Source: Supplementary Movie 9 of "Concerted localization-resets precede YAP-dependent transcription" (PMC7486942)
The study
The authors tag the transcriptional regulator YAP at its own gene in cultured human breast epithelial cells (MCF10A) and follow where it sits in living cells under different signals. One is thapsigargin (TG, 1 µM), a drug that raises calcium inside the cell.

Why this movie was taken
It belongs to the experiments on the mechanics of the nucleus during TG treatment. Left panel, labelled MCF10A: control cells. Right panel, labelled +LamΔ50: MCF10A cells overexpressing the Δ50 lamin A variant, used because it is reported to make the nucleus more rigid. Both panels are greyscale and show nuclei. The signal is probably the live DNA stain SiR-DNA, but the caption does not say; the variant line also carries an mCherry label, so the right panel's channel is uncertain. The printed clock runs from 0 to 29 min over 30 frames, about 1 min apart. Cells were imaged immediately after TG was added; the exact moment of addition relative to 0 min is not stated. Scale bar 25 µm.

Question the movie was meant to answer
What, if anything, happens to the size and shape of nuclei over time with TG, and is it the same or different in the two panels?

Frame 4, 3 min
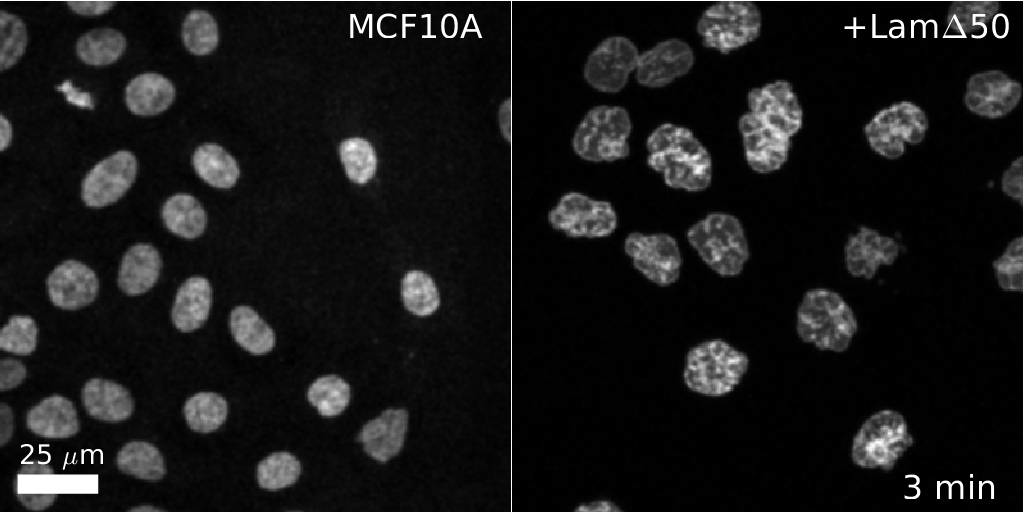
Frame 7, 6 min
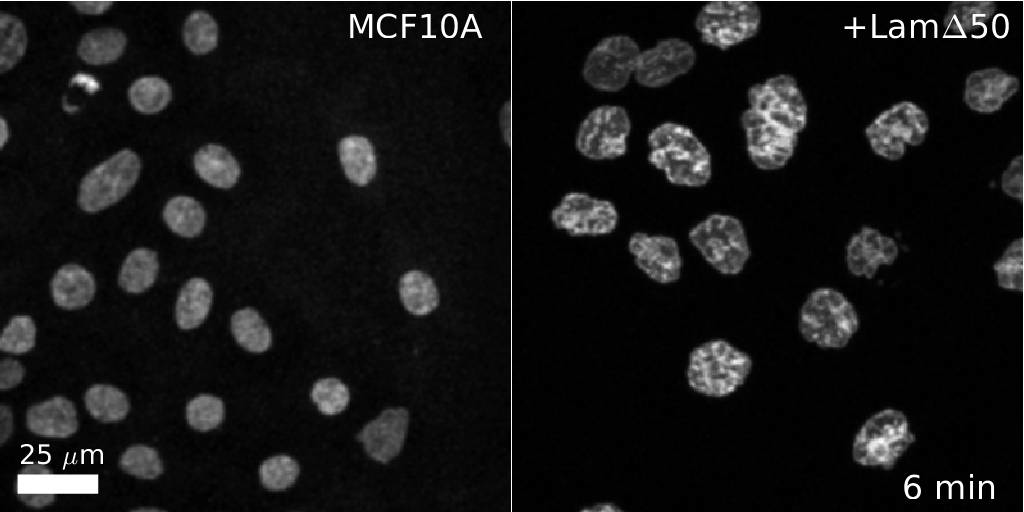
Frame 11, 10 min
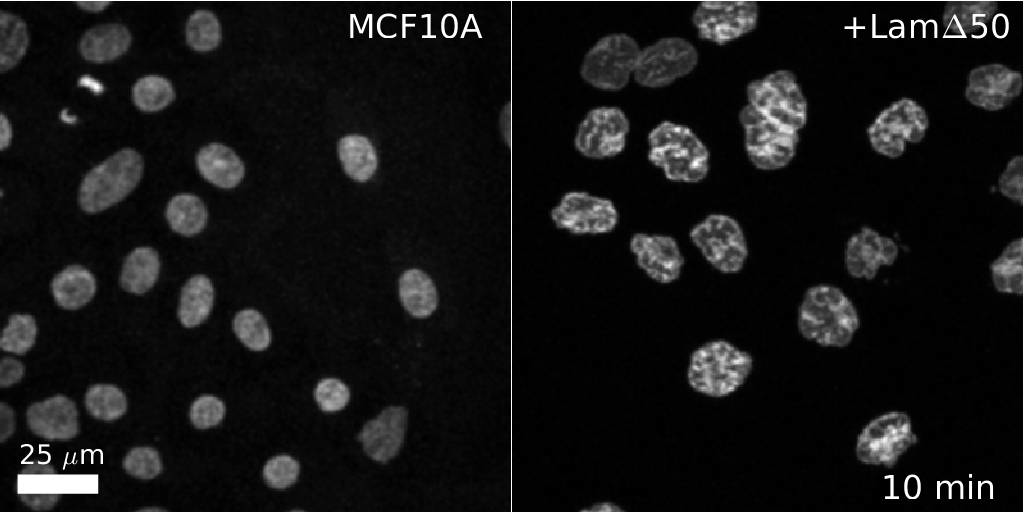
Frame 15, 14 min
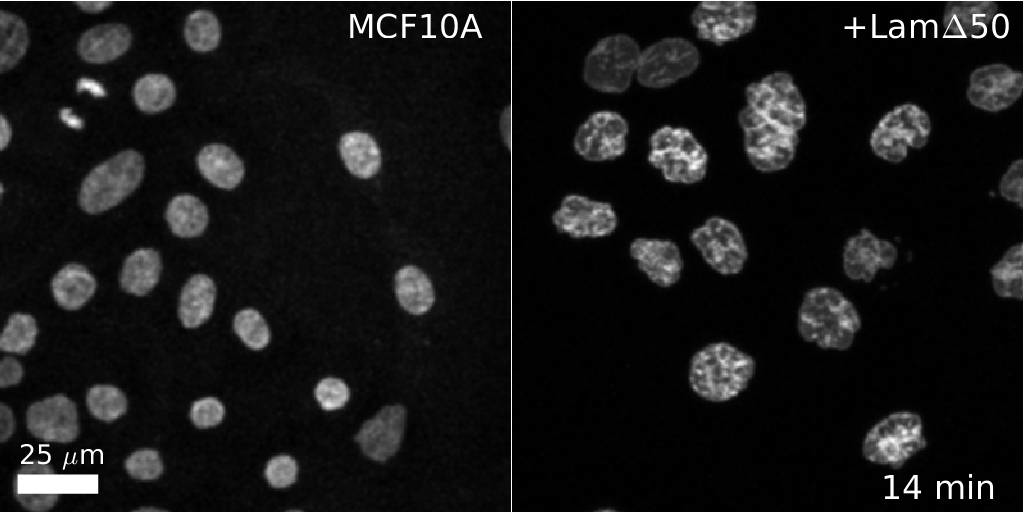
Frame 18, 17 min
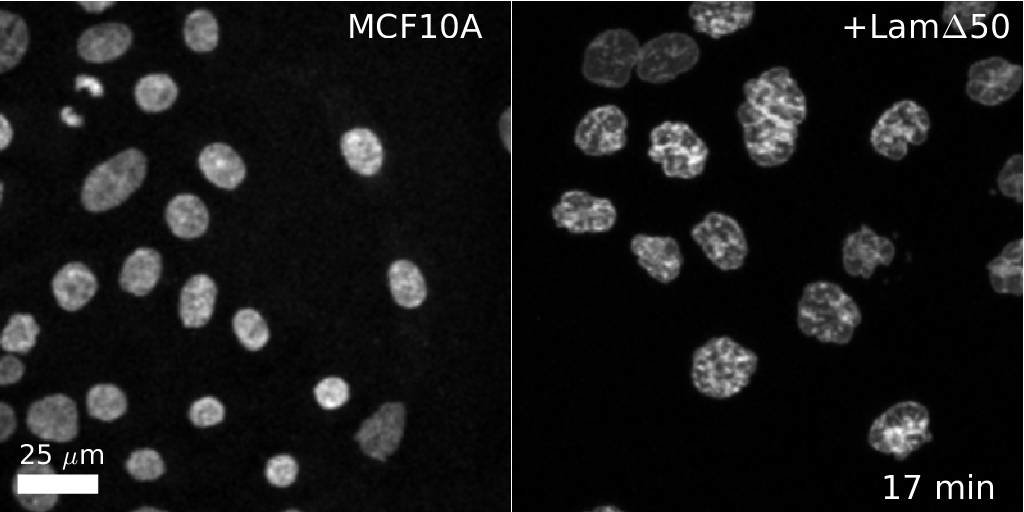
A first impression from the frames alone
One synchronous nuclear contraction splits into two lasting fates, with recovery in some cells and continued shrinkage in others. Seen: every measured nucleus loses area by 5–7 min. Some then return to about their starting size by about 10 min, while others keep shrinking to half to two-thirds and stay there. The same split occurs with LamΔ50 at smaller amplitude. Strong shrinkers lie together, yet adjacent LamΔ50 nuclei (the stacked-lobe nucleus and its bright neighbour) take opposite fates. Known: thapsigargin raises cytosolic calcium, which can rearrange actin and open ion channels. Inference: a brief shared squeeze could be followed by a separate, all-or-none process such as ion and water loss in only some cells. A median area would hide the two groups. Numbers are small and there is one field per panel.

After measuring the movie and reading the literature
Calcium-squeezed nuclei part ways after shared shrinkage
When a drug raises calcium, all 31 nuclei we could measure narrow within minutes; 14 of them end near their starting size while 11 stay at about half to three-quarters for the rest of the half hour, and the paper's longer recordings suggest, without proving it for these cells, that many such nuclei recover later.

What counts against a simple story comes first. There is no vehicle movie, no 3D volume and no calcium signal in these cells, so the cause is untested. And none of the 11 most shrunken nuclei recovers within the clip.

What is seen: after thapsigargin all 31 measurable nuclei narrow, 29 of them crossing 95% of starting area at the 2-3 min clock. They then part ways. In control 6 of 18 end at 0.9 or more, 7 at 0.47-0.65 and 5 between. In LamΔ50 8 of 13 end at 0.9 or more, 4 at 0.65-0.76 and 1 at 0.87. The named neighbours end at 1.02 and 0.65. Recovery by 10 min is rarer than claimed: 4 of 18 and 4 of 13 are back to about 0.95. Shared dimming in the control panel, simulated blur and other thresholds do not explain the final differences.

Are there two groups? At 10-12 min two fit better than one in both panels, but a single peak is rejected only in LamΔ50 (p 0.014; control 0.09). For final area it is rejected in neither. Strong shrinkers in control show no second onset, only a decelerating decline. The apparent clustering is largely a gradient across the field: once that is removed, Moran's I falls from 0.43 to 0.10 and from 0.34 to 0.00.

Are the fates lasting? Four of 6 intermediate nuclei are re-expanding. In Movie 8, with a PKC inhibitor present, both nuclei still small at 30 min regained full size by about 50-100 min. Fig. 4d in the paper, read by eye, shows single-nucleus traces that drop together, fork around half an hour and mostly rejoin by about an hour, while a few stay low for three hours. So lasting shrinkage is a minority outcome there; for the 11 nuclei here it is unknown.

I favour one calcium-timed compression with widely varying recovery, at about even odds. A separate process such as water loss remains possible (0.25): stain concentrates as area falls, but a taller nucleus in a projection would look the same, and imaging depth is not stated.

The paper plots this variation but its text does not describe it, and Supplementary Fig. 3e gives only means. The nearest known result is the source itself; other papers opened offer mechanisms, not outcome classes. What is left as new is modest: counts of outcomes, including with LamΔ50.

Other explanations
1) Separate all-or-none second process, e.g. ion and water loss in some cells (first reader), about 0.25. For: split at 4-5 min, no recovery in 0/11 strong shrinkers, two-group lean at 10-12 min; control shrinkers' stain rises to 1.62x with total near 0.96, recoverers 1.13x. Against: no second onset in control shrinkers, 6 intermediate nuclei, final area not provably two-peaked. No channel block, cell volume or ion measurement exists here.
2) Persistent shrinkers became taller, about 0.15. Not excluded: section depth or projection is not stated. A thin section with concentrated stain would argue against it; a projection would not.
3) Position-dependent effect (drug delivery, density, focus tilt), about 0.08 as main cause of the split. For: field gradient explains 40% and 32% of variance, control nuclei dim together. Against: adjacent nuclei take opposite fates, brightness recovers while area does not, dim/blur and threshold tests.
4) Early death-related shrinkage, about 0.02: no fragmentation seen by 30 min.

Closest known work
PMC7486942 (source, opened): nearest. Same cells, drug and measure, control traces in Fig. 4d. Left as new: only a description of the fork, counts per outcome, and single-cell LamΔ50 outcomes.
PMC6872576 (passages opened): thapsigargin and A23187 trigger nuclear actin assembly in NIH3T3; possible mechanism, no area fates in those passages.
PMC12868199 (passage opened): calcium ionophore induces a perinuclear actin rim in HeLa within seconds; candidate for the squeeze, no area split there.
PMC9913253 (passages opened): ionomycin or thapsigargin with actin-cortex contraction in breast tumour cells; different readout.
PMC7644884 (passages opened): contraction-driven water loss in apoptosis; theory.
Other search hits seen as openings only.

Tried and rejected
Late recovery within this clip: 0/11 strong shrinkers. Neighbour clustering: mostly a field gradient. Early drop as predictor of final area: rho 0.34, p 0.17 and 0.21, p 0.49; starting area: p 0.58 and 0.64; spacing: rho 0.45, p 0.06 control, p 0.46 LamΔ50; blur or dimming as cause: rejected. Movie 12: few nuclei, unstable segmentation. Movie 8 plain MCF10A and LamΔ50 panels: judged by eye not measurable because YAP evens out across the nucleus. Could not be run: vehicle control, 3D volume, calcium in the same cells, digitising Fig. 4d.

